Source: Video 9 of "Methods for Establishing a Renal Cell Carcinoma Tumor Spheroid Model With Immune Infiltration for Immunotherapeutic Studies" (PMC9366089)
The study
The authors develop methods for making renal cell carcinoma spheroids, adding immune cells to them, and using them to test immunotherapies.

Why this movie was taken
It belongs to a live-imaging spheroid killing assay. A 2-day-old spheroid of 10,000 RCC7 cells (human clear cell renal carcinoma line, PD-L1 positive) sits in a round-bottom cell-repellent well. Depending on the condition, wells received no PBMCs, or 100,000 allogeneic human PBMCs (10:1), non-activated or activated for 48 h with IL-15, with no drug or the anti-PD-1 antibody nivolumab or pembrolizumab (10 µg/mL). The file has no caption, so the exact condition is uncertain; small cells around the spheroid suggest PBMCs were added, and file order suggests (not confirmed) the IL-15-activated plus pembrolizumab well. Single panel: brightfield (grey) with propidium iodide (red, marks dead cells; background set so that spheroids without PBMCs show no red). Incucyte, 4x, nominally every 2 h; printed clock 0 to 5 d 14 h. No scale bar.

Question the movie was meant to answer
Do the spheroid's shape and integrity and the propidium iodide signal change during the culture, and if so when and where?

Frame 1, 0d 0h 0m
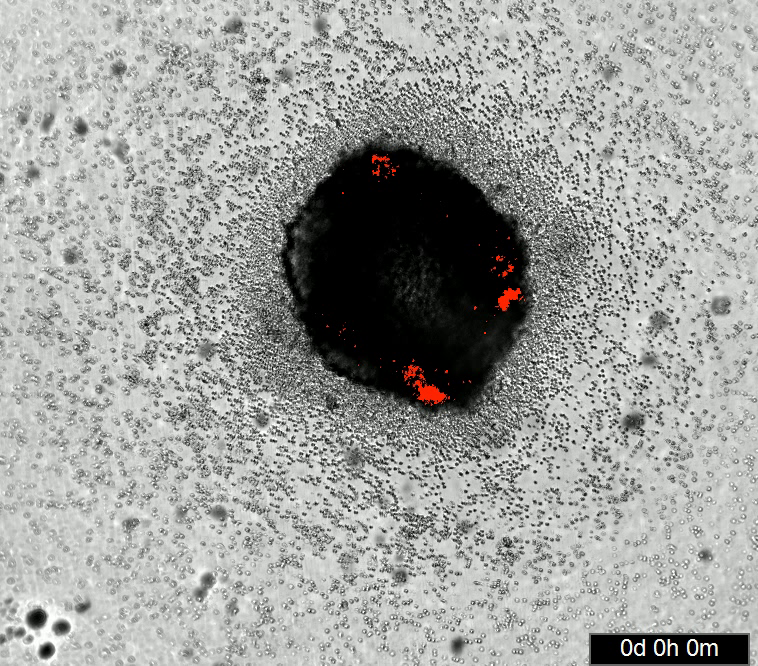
The renal carcinoma cells have built a compact three-dimensional tissue: two days after seeding, about 10,000 RCC7 cells, unable to grip the repellent well, have clung to one another tightly enough to block most transmitted light. The small round cells around them are almost certainly PBMCs, a mix dominated by T cells with NK cells, B cells and monocytes. They already crowd against the tumour margin, but the round-bottom well would bring them there by gravity, so this crowding is not yet evidence of attraction.

In other work, NK cells and T cells kill on contact by releasing perforin and granzymes, and IL-15 arms both. PD-L1 on tumour cells restrains PD-1-bearing lymphocytes, which anti-PD-1 antibodies can relieve; donor mismatch may also provoke T cells. The assay asks whether such an attack can break this tissue, although this well's exact treatment is unconfirmed.

For now the spheroid is intact, with a continuous, slightly angular edge. Propidium iodide, which enters only cells with ruptured membranes, marks a few patches near the rim, while most of the spheroid is unmarked. Companion wells from the same study, three without visible PBMCs and two with them, show no such patches at this clock time, so ordinary death during spheroid formation is an unlikely explanation. Damage while this well was handled, dead PBMCs stuck to the surface, or killing that began before imaging would all fit. Dead cells deep in the opaque core could be missed.

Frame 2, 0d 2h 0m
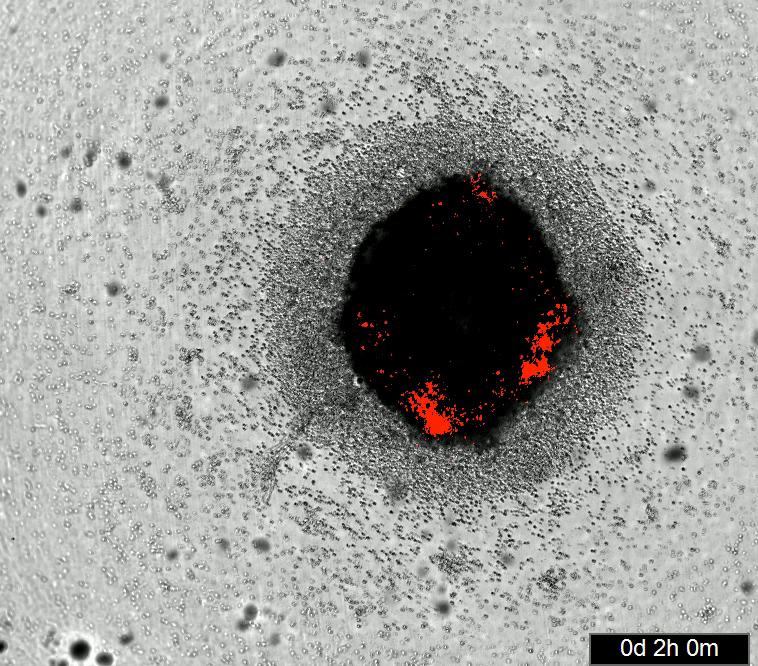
The PBMCs are piling up around the tumour, and more cells in its rim are taking up propidium iodide. The thin halo of small cells has become a broad, dense collar while the surrounding floor has thinned, so many more lymphocytes can now reach the tumour surface. Settling down the curved well probably explains most of this, though crawling may contribute.

The spheroid stays whole and compact, but has turned by roughly 20 degrees: its dead patches keep their order around the margin, so they are attached to the tissue. Those patches have enlarged, and new specks extend along the rim between the two largest, while the centre remains nearly unmarked. Perforin and granzymes can rupture a target within this time, so early contact killing is plausible. However, growth from existing patches also fits dye still entering cells that were already damaged, and dead PBMCs on the surface cannot be excluded. Any killing has not yet loosened the tissue.

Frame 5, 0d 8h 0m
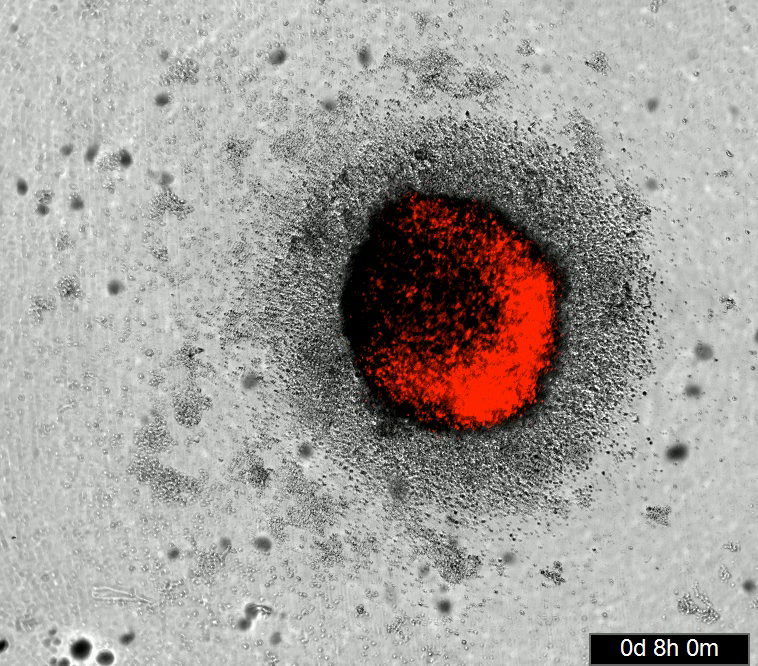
Membrane rupture is now spreading across the tumour tissue, as expected if the PBMCs are killing it from its surface. The propidium iodide patches first grow and join along one flank, forming a continuous crescent by 6 h. By 8 h new speckles cover most of the formerly unmarked middle, while the opposite flank stays mostly unmarked. This continued spread makes slow staining of already damaged cells an unlikely sole explanation. Dead PBMCs may contribute, but the collar itself shows almost no marked cells. The speed favours NK cells or already primed T cells, since naive alloreactive T cells usually need days. The middle signal may come from the surface facing the objective rather than the core.

The spheroid stays coherent, turning again before settling, and becomes rounder and slightly smaller in outline. Contraction or dying-cell shrinkage could explain this, as could tilting. Outside, PBMCs gather into clumps, probably through LFA-1–ICAM-1 adhesion, which is common in activated lymphocytes.

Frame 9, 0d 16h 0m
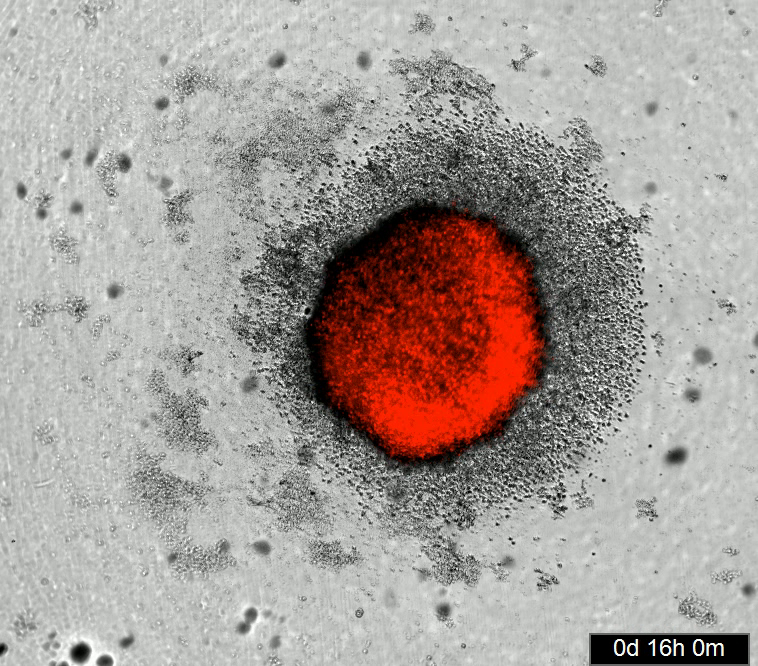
Membrane rupture has now reached nearly the whole visible tumour. Propidium iodide fills the previously spared flank mostly between 8 and 12 h, then changes more slowly; the crescent where death began remains brightest. Separate speckles merge into a diffuse glow, as expected if dead cells accumulate at several depths, although this widefield view cannot show whether the core is dead or every cell has died. A thin unmarked margin persists, probably surviving tumour cells or live PBMCs attached to the surface.

The tissue still holds together, so cell death is running ahead of disintegration: dead cells can stay bound by remaining junctions and matrix. Its outline has stopped shrinking and widens by about 6%, which fits swelling of dying cells, early loosening or PBMC entry, though flattening or tilting is possible. Companion spheroids without visible PBMCs narrow by a few percent over the first 16 h and stay unmarked, so widening is not simply what an RCC7 spheroid does with time.

The PBMC collar thins on one side as the spheroid shifts that way, and outlying cells gather into tighter clumps. Some PBMCs have probably joined the tumour, but entry is not resolved.

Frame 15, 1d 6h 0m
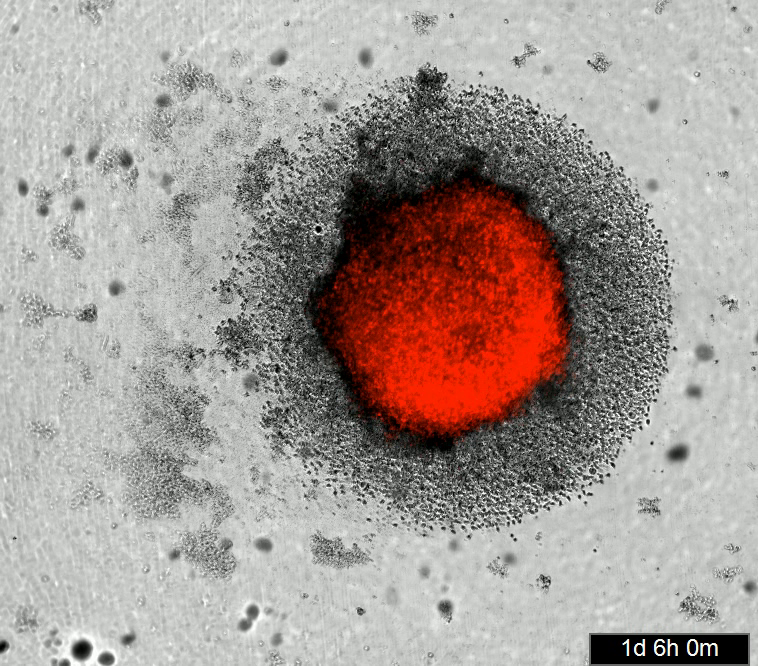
The PBMCs are now behaving as an active, cohesive population, pulling together around the tumour and docking onto it in clumps. Around 18 h one outlying cluster connects to the spheroid by a strand of cells and is absorbed within about two hours, and another compacts beside the tumour and merges with its edge. Distant clusters barely move, so adhesion and crawling among connected cells explain this better than settling alone. The collar becomes a broad, nearly circular disc.

The tumour margin, still smooth at 20 h, becomes knobbly, with dark lobes growing mainly on the flank where death came last. They carry little propidium iodide, so they are probably live PBMC clusters, which favours PBMCs as much of the unmarked rim; loosening tumour cells are possible.

Propidium iodide strengthens gradually across the middle, consistent with further death, while the late-dying flank stays dimmer, though attached clumps could mask signal there. The tissue remains one mass: its surface is being remodelled, but it has not broken up.

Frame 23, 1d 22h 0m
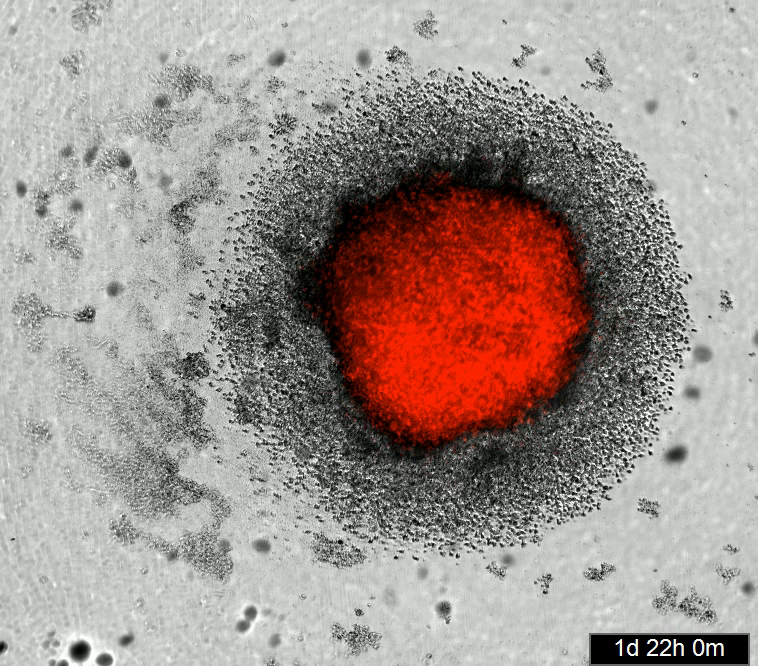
The tumour is now mostly dead but still holds together, while the PBMC population around it stays mobile and spreads out. Propidium iodide rises slowly across the middle, and the late-dying flank remains dimmest, so the fast wave of membrane rupture is over and only gradual additional death, or dye reaching deeper dead cells, continues. Saturated signal near the original crescent would hide any further increase there.

The stained area widens by about 7%, and a few specks now reach into the dark lobes at the margin. This fits swelling or slight loosening of dead tissue, or some attached PBMCs dying. No fragments break away, so residual adhesion and matrix probably still bind the corpses.

Two PBMC clumps apparently join the tumour. One leaves the collar's outer edge after 1d 8h, and by 1d 10h a similar clump sits against the late-dying flank. Another rounds up at the outer edge by 1d 14h, moves inward by 1d 20h and is no longer distinct at 1d 22h. Frames two hours apart leave their identities inferred, but repeated inward movement supports active migration. Yet the collar as a whole expands, with individual cells dispersing at its edge. Crawling or passive spreading could explain this; IL-15-driven proliferation may contribute, but divisions are not resolved.

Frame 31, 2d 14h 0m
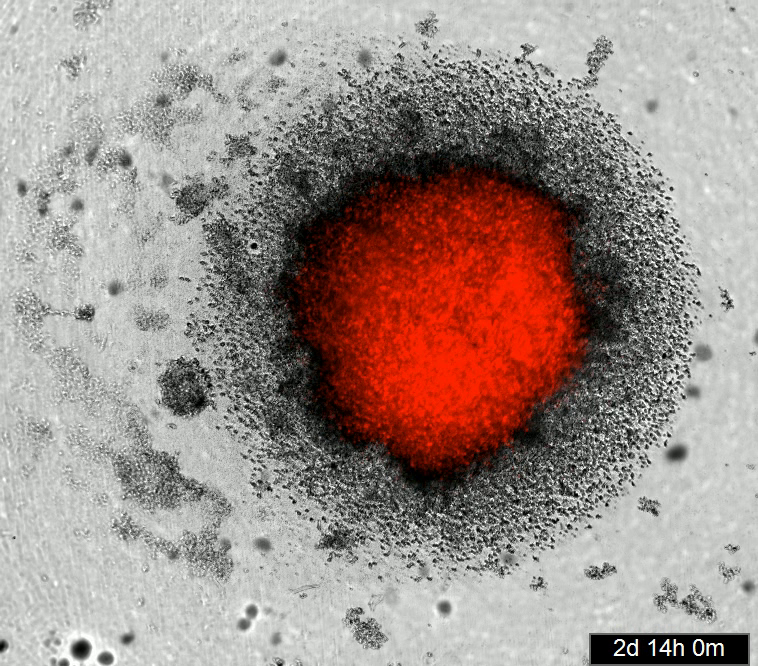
The dead tumour tissue is slowly widening, while the PBMCs beyond it keep aggregating. The propidium iodide area grows by just over a tenth in width, gradually throughout and somewhat faster from about 2d 6h, when it extends mostly toward the late-dying flank and marked cells begin to occupy ground where unmarked lobes sat. Dead tumour cells spreading as their junctions fail, or attached PBMCs dying, would both fit; flattening or slight turning could add to it. That flank remains dimmest but is more evenly speckled, and the strong signal is less confined to the original crescent, as expected if death has become nearly general. The margin stays ragged, yet no fragments separate, so loosening is not disintegration.

Outside, a loose PBMC group beside the collar draws together and, between 2d 12h and 2d 14h, rounds into a compact, unmarked ball as the cell layer around it thins. Such rapid compaction suggests live, motile cells adhering to one another, probably activated lymphocytes. Darker clusters also form within the collar, whose outer edge has nearly stopped expanding.

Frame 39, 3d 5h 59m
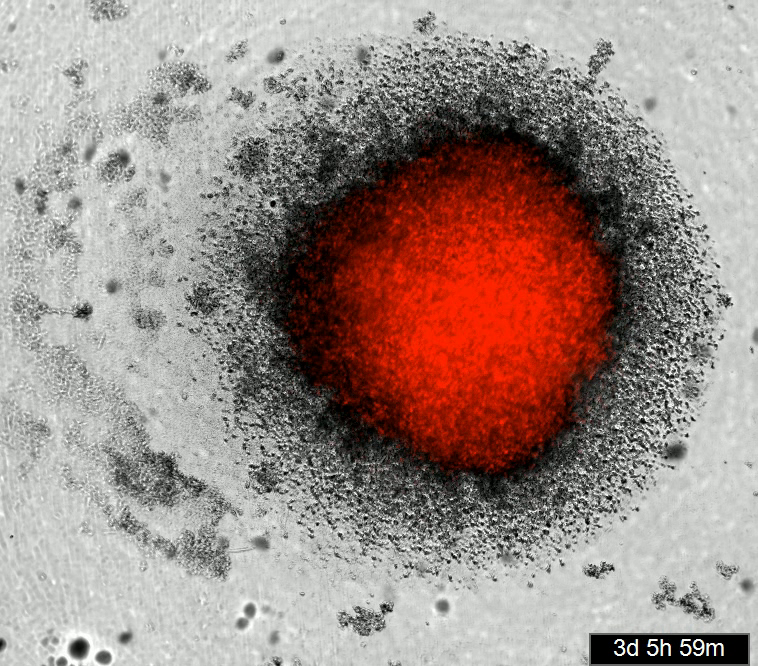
The PBMCs are still delivering cell clusters to the tumour, while its dead tissue spreads into a broader, rounder mass. The compact ball formed earlier stays put until 2d 18h, then leaves its place; two hours later a similar dark clump sits on the nearest tumour flank, and it soon blends into the margin. Collective crawling or pulling by adherent cells could move it, but a compacted ball might also roll down the curved well. Smaller clumps join the collar more slowly.

The propidium iodide area widens by about 7 to 9%, with the late-dying flank bulging outward by 2d 22h. The original crescent fades into a bright centre surrounded by dimmer, speckled tissue. A mound of dead cells, thickest centrally, would give this pattern; dead tumour cells creeping outward, dying attached PBMCs and turning could all contribute. The central brightness therefore need not mean new killing there. No fragments detach, so the corpses remain bound together.

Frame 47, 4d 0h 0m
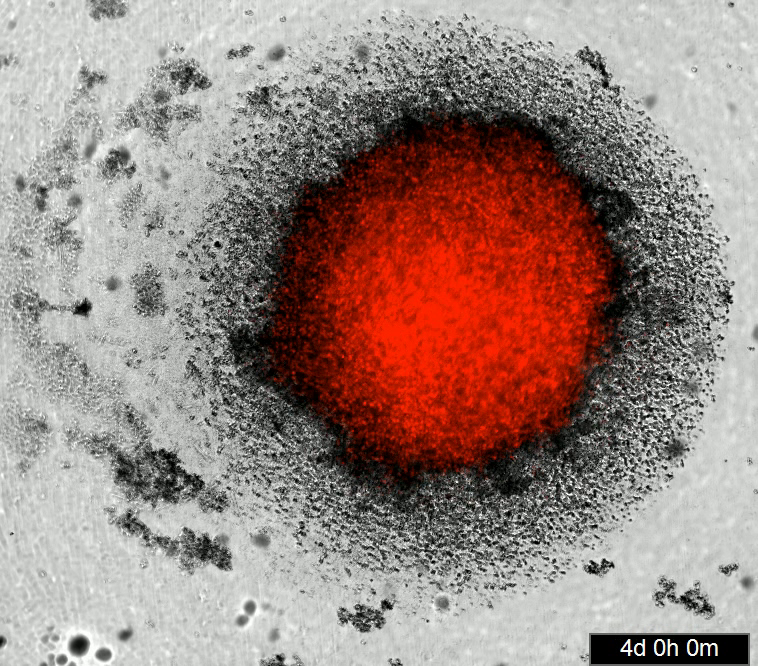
The PBMCs remain motile around the dead tumour and keep remodelling its surface, while the corpse mass goes on spreading. A clump in the collar beside the late-dying flank approaches the margin and apparently merges with it around 3d 16h. Dark lobes then appear, shift and fade around the rim within hours, which fits live lymphocyte clusters crawling and regrouping better than fixed tumour outgrowths. Outlying PBMC sheets also contract into denser, separate clumps, while the collar widens slightly and thins at its edge. Only faint, scattered propidium iodide specks appear there, so most of these cells probably keep intact membranes.

The propidium iodide area widens by roughly 8%, about as fast as before, while the whole dark mass that contains it widens by only about 5%. The stain is therefore also filling in the unmarked rim, as expected if dead cells push into it or PBMCs docked there die. Its bright centre drifts toward the late-dying flank, leaving the opposite side dimmer and more speckled. Dead cells shifting or settling into a new mound would explain this; late death in that flank may add to it, and dye loss from degrading DNA could dim the older dead region. The mass still sheds no fragments.

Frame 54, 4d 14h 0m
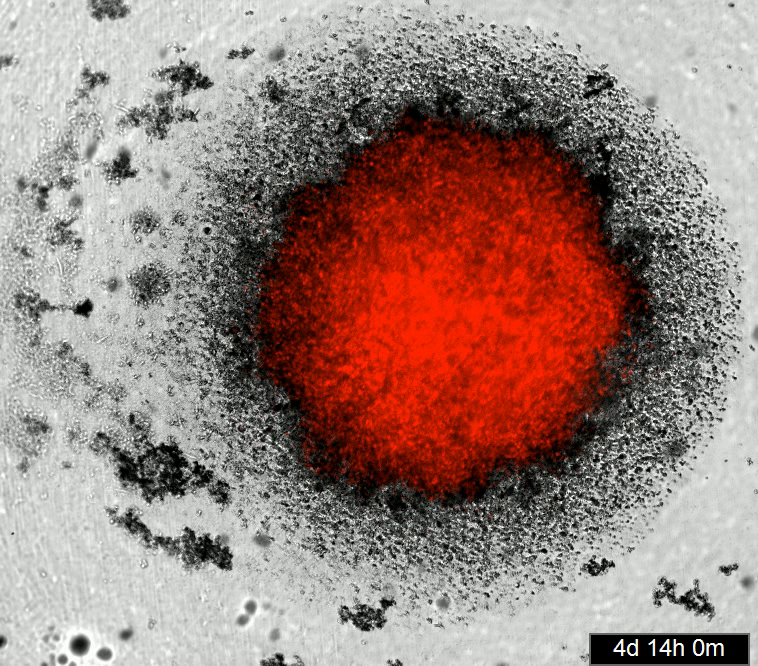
The dead tumour keeps spreading outward without disintegrating, while live PBMCs continue to regroup around it. The propidium iodide area widens gradually by nearly a tenth, and marked cells now occupy parts of the rim where unmarked lobes sat at 4d 0h. Its strongest signal expands from a central patch into a broader plateau. Dead cells slumping sideways as adhesion decays would produce both changes; dying PBMCs in the lobes could add to the marked rim. The previous drift of the bright centre therefore need not mark a site of new killing.

Dark lobes still change shape and place within hours, consistent with motile lymphocytes. A clump just outside the collar moves inward and joins its edge, while distant sheets condense into darker clusters and leave clearer floor between them. Propidium iodide specks remain sparse in the collar, mostly beside the tumour, and could be dying PBMCs or shed tumour cells. No large fragment separates, so probably residual matrix and adhesion still bind the corpses.

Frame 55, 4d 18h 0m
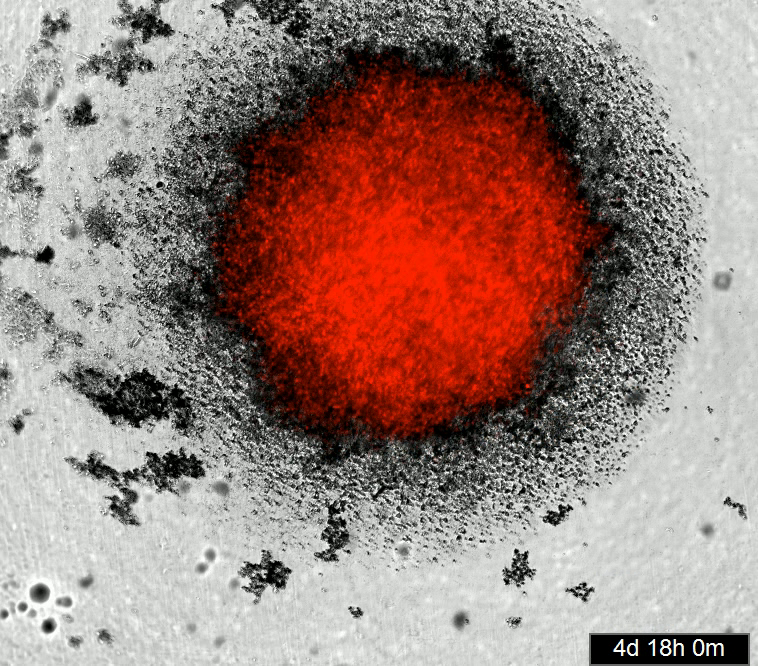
The dead tumour holds its form over these four hours, while loose PBMC clumps beyond the collar are abruptly rearranged. The tumour, its collar and settled bubbles all shift together, so the apparent jump is the well moving under the camera rather than tissue migration. After allowing for that, the propidium iodide area is only 1 to 2% wider and its bright centre remains broad. So small a change is close to what the earlier pace would give in this time, so it shows neither a pause nor a burst of spreading. The corpses evidently stay bound firmly enough to move as one mass without shedding a large fragment.

On the floor below the tumour, clumps that had hardly moved for hours are suddenly displaced, apparently mostly sideways and by up to a fifth of the tumour's width or more, and one now stretches to the collar's edge. A clump in the upper outer collar is no longer where it was, and may have joined the upper margin. Other clumps and the larger aggregates keep their places. A sudden step that coincides with a shift of the well fits loose clumps sliding when the plate was disturbed better than crawling, so it says little about motility. The collar remains nearly free of propidium iodide, suggesting that most PBMCs still have intact membranes.

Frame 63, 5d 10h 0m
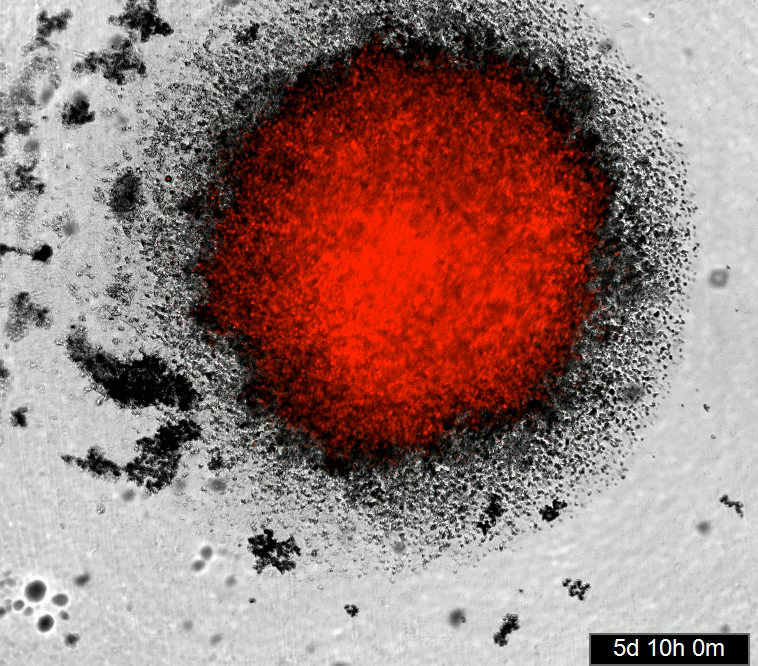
The dead tumour keeps up its slow spread, while a few PBMC clusters converge on it. The propidium iodide area widens by about 6 to 7% over these 16 hours and overtakes parts of the collar, whose outer edge hardly moves. Its strong signal shrinks to a smaller patch with broad speckled shoulders, as expected if poorly held corpses slump into a flatter mound. Dying PBMCs could add to the marked rim.

One clump at the lower collar edge is gone by 4d 20h, probably merged inward, and its neighbour travels gradually into the collar by 5d 10h while other outlying clumps stay nearly still. That selective, inward movement favours cell crawling or pulling over a jolt to the well, though sliding down the curved floor remains possible. Larger aggregates beside the tumour also fold and compact.

Propidium iodide stays sparse in the collar, so most PBMCs probably remain intact. Even after days of extensive death, no large fragment separates: loss of viability has far outpaced loss of cohesion.

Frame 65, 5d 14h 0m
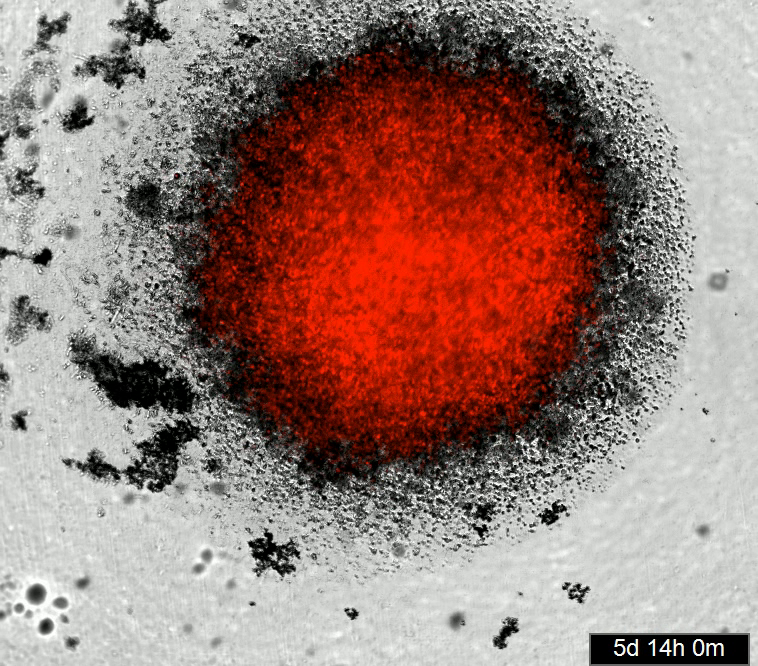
The dead tumour shifts within its PBMC collar without a clear change in its overall outline, while a live-looking PBMC clump keeps moving inward. Propidium iodide advances into the notch beside the large PBMC aggregates but draws back slightly along the opposite margin, and its strong signal broadens and moves a little toward the flank where death began. Slumping or slight tilting of a soft mound of corpses explains such uneven changes better than new killing, although dying attached PBMCs could add marked cells at the advancing rim.

A dark clump in the collar beside the late-dying flank moves steadily toward the tumour, and material now partly bridges the gap between them. Larger neighbouring aggregates barely move, so crawling or adhesive pulling is likelier than a jolt to the well. An isolated clump outside the collar disappears by 5d 12h, but its fate is not visible.

The assay therefore ends with extensive, probably near-general death in a tissue that never breaks apart. Three companion wells without visible PBMCs stay almost unmarked throughout and end no wider than they began, so this death and widening go with the presence of PBMCs. The wells carry no treatment labels, so IL-15 or PD-1 blockade cannot be credited.

